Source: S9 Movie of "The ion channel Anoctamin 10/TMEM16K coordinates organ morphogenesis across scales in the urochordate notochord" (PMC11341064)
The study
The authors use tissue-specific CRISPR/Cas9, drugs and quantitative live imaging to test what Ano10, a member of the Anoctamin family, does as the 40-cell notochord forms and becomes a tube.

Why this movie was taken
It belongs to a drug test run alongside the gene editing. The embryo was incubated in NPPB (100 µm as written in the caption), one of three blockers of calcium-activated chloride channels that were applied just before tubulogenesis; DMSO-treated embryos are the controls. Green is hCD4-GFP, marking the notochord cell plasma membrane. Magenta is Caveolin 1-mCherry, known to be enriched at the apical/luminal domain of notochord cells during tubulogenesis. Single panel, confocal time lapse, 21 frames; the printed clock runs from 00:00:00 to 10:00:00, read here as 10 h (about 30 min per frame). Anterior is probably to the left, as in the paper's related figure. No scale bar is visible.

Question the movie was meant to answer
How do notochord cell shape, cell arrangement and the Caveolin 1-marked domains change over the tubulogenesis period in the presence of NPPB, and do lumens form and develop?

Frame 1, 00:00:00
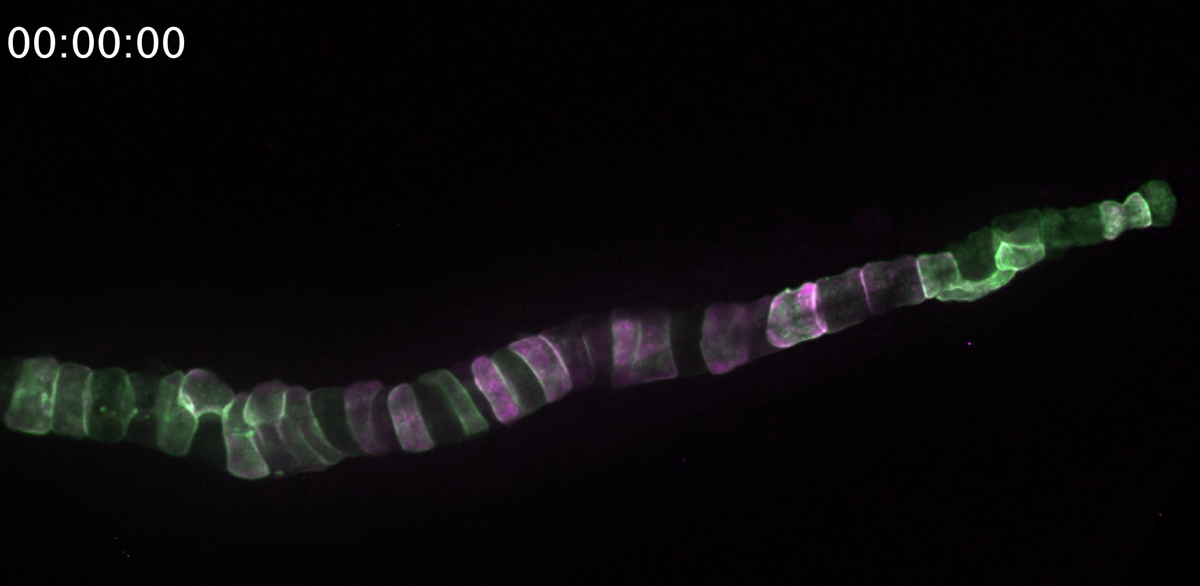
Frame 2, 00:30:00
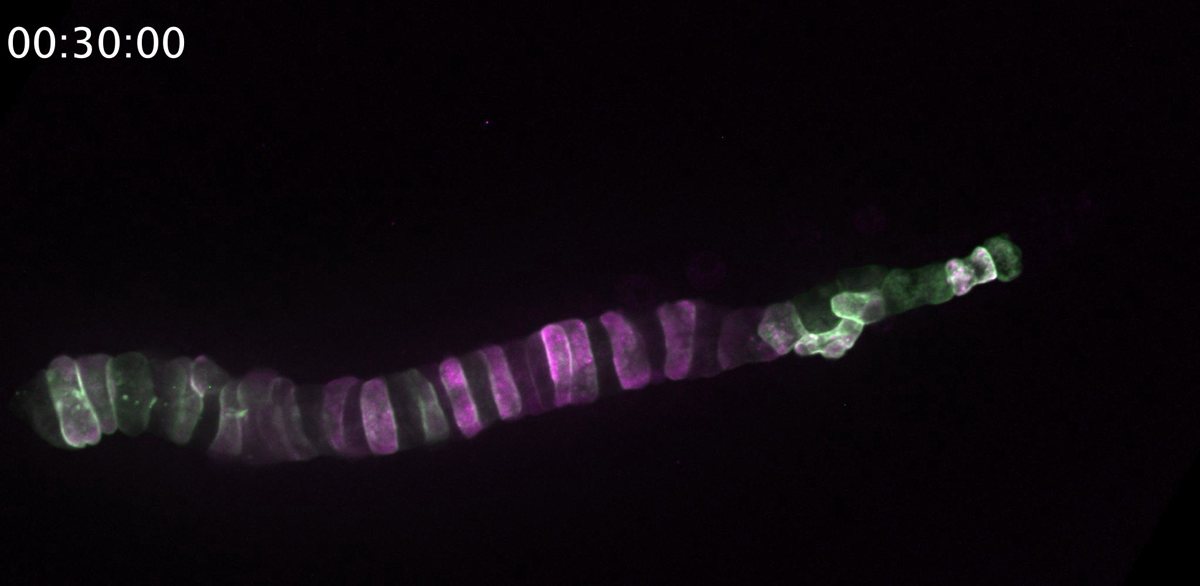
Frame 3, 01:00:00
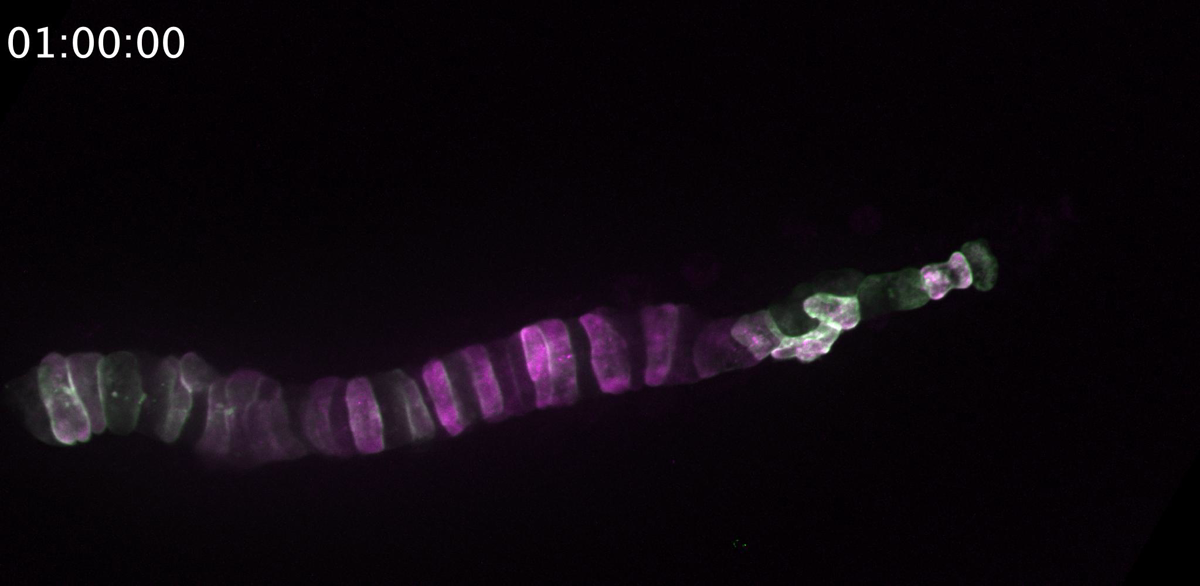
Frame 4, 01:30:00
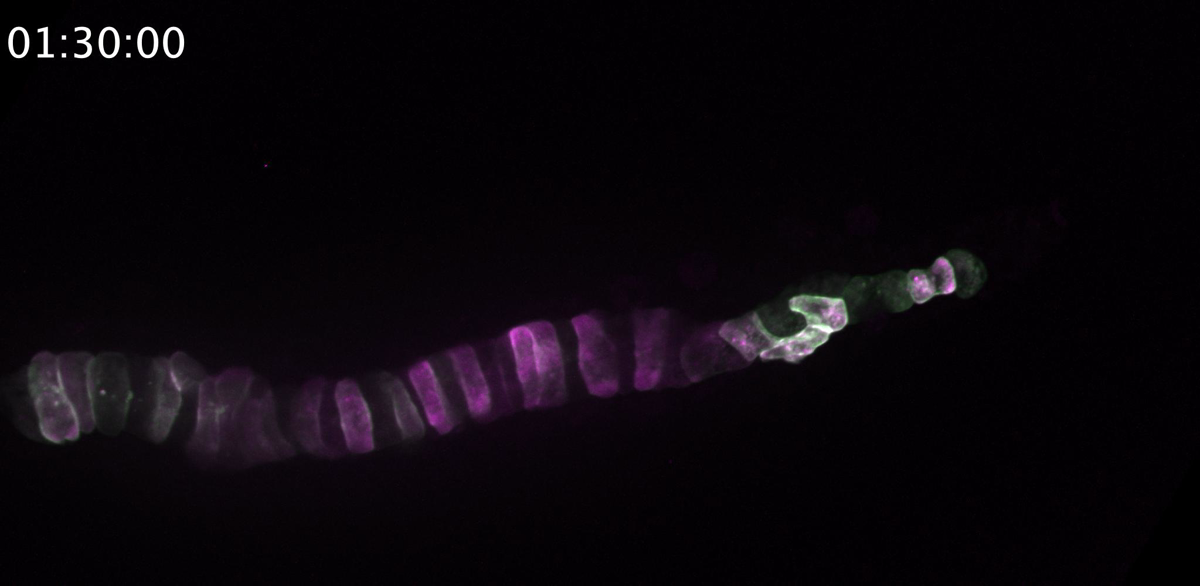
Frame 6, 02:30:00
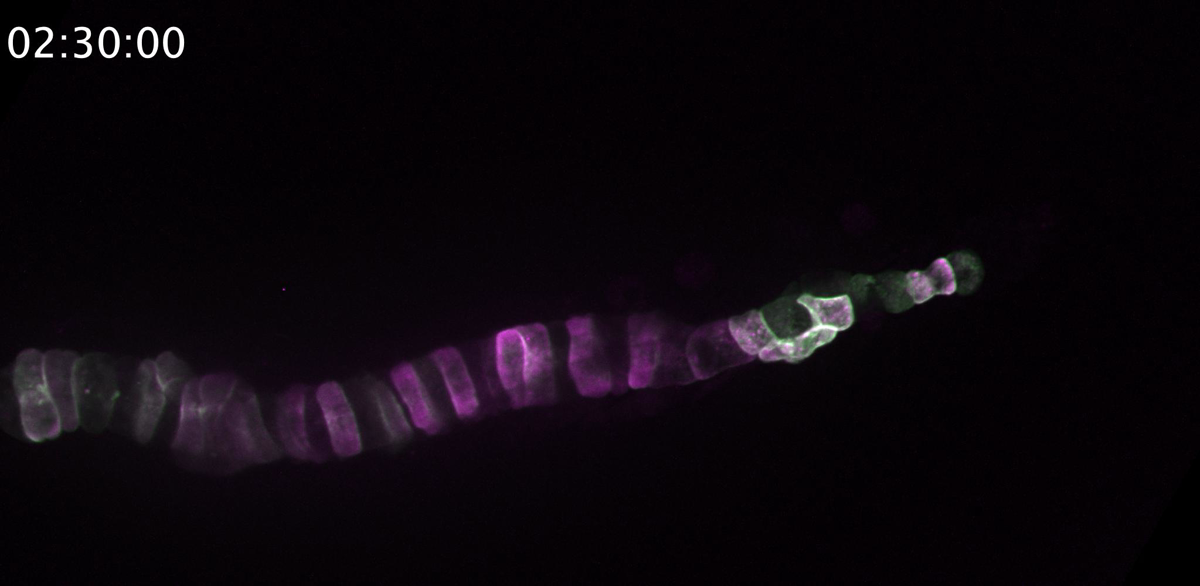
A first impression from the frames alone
One early, uneven axial collapse of the notochord that never recovers. Seen: between the first two frames the rod loses about one-sixth of its length and mid-notochord drums become thinner along the axis and taller. The span then nearly stops changing by 01:30, regains about 5% by 04:00 and plateaus. Faint bodies alongside keep their spacing. Known: these cells normally elongate before tubulogenesis through an equatorial actomyosin ring (PMC3913557). Inference: a stored axial strain may be released in a step, through lost equatorial tension, loss of sheath constraint or abrupt volume change. If drug-induced, NPPB would act upstream of lumen secretion and the missing lumens could be secondary. Only one frame interval covers the event, so drug onset, handling and muscle contraction remain alternatives.

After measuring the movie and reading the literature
One early collapse of a drug-treated notochord
In one sea squirt embryo filmed in a chloride-channel blocker, the rod of notochord cells shortened by about a fifth within half an hour, most cells becoming shorter and fatter, and it never regained its length; why is untested, and compression of the whole tail is somewhat likelier than a failure inside the notochord cells.

What is missing comes first. The cause cannot be tested: one NPPB embryo, one frame interval, no film of drug addition, no muscle or actomyosin label. One measurement also goes against my preferred reading: faint bodies beside the tail kept their spacing while the notochord next to them shortened to 0.6-0.7.

What is seen. Cells can be matched across the first interval. Between 00:00 and 00:30 the distance from an anterior landmark to the posterior tip fell to 0.82, and to 0.80 by 01:30. Of 15 intervals 12 shortened, one did not change, and the two at the tail tip did not shorten; the posterior-middle fell to 0.66. Of the 12 shortened intervals 10 became taller and two did not. Length times height squared averages 0.97, so the rod is squashed rather than drained on average, but single intervals spread from 0.72 to 1.28 by frame 4 and depth was not measured. The posterior half then regained about 5% and partly lost it. Frame geometry is constant; display and focus shift slightly after frame 1.

Other movies. In 0 of 5 does the start show a step: 1.01-1.05 after one frame, with weaker tracking in three of them. T16A looks buckled from about 4 h by eye; its later length was not measured. NS3728 ends at 1.03 after a peak of 1.06, with some posterior segments at 0.89-0.93, so mild local shortening occurs there too, late and gradual.

Explanation. The faint tissue beyond the notochord tip moved back with it, one landmark that is cut off in frame 1. I lean to compression of the whole tail by contraction or handling, about 45%, all inferred. Strain release inside the notochord gets 25%: it fits the flank bodies, but blebbistatin displaces the ring in elongated Ciona notochord cells without significant length change (PMC4612727). The claim that missing lumens follow from collapse does not generalise: the paper reports normal lumen initiation and reduced expansion for all three blockers, and the T16A and NS3728 movies have no early collapse.

Source and literature. S6C Fig shows this embryo long at 0 min and shorter at 60 min without comment. No paper found describes it. What is new is a description of one embryo. Several NPPB and DMSO embryos filmed from before drug addition, with muscle and epidermis labelled, would settle the cause.

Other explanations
(1) Release of axial strain within the notochord after NPPB (lost equatorial tension or sheath constraint): about 25%. For: flank bodies not compressed; volume kept on average. Against: blebbistatin shifts the equatorial ring in elongated cells with no significant change of cell length (n=10, PMC4612727); the two other blockers show no step. Needs an actomyosin or sheath reporter: not available. (2) General toxicity or a poor embryo: about 15%; posterior cells were already crumpled in frame 1. (3) Abrupt cell water loss: about 5%; mean length x height squared 0.97, but 5 of 15 intervals are at 0.72-0.81 by frame 4, so local loss is not excluded. (4) Tilt, focus or display alone: about 5%; focus and display do change, but the middle shortens while the tip does not, and 10 of 12 shortened intervals are taller. About 5% left for others.

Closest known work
Nearest opened: PMC4612727: blebbistatin on already elongated Ciona notochord cells stops elongation and shifts the ring, length unchanged. Same cells and stage range, acute drug; differs in that no shortening occurred. PMC3913557 (opened): cofilin-mutant cells shortened with larger diameter, squeezed by neighbours. Same: short fat cells; differs: single mutant cells, not a rod collapsing in 30 min. PMC13042197 (not opened, abstract only): actomyosin in notochord lumen formation. Left as new: only the description of one NPPB embryo whose rod shortened by about 18% in one 30-min interval. Searches on NPPB, tail muscle/buckling and recoil found no match.

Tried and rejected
Magnification or re-rotation and duplicate frames; tilt; whole-rod water loss; a general effect of starting imaging or of all three blockers. Flank bodies as proof that epidermis did not shorten: not accepted, identity unknown and they do not follow the later rebound. The automatic tracker jumped for some bodies at frame 1, so those positions were read from the images.

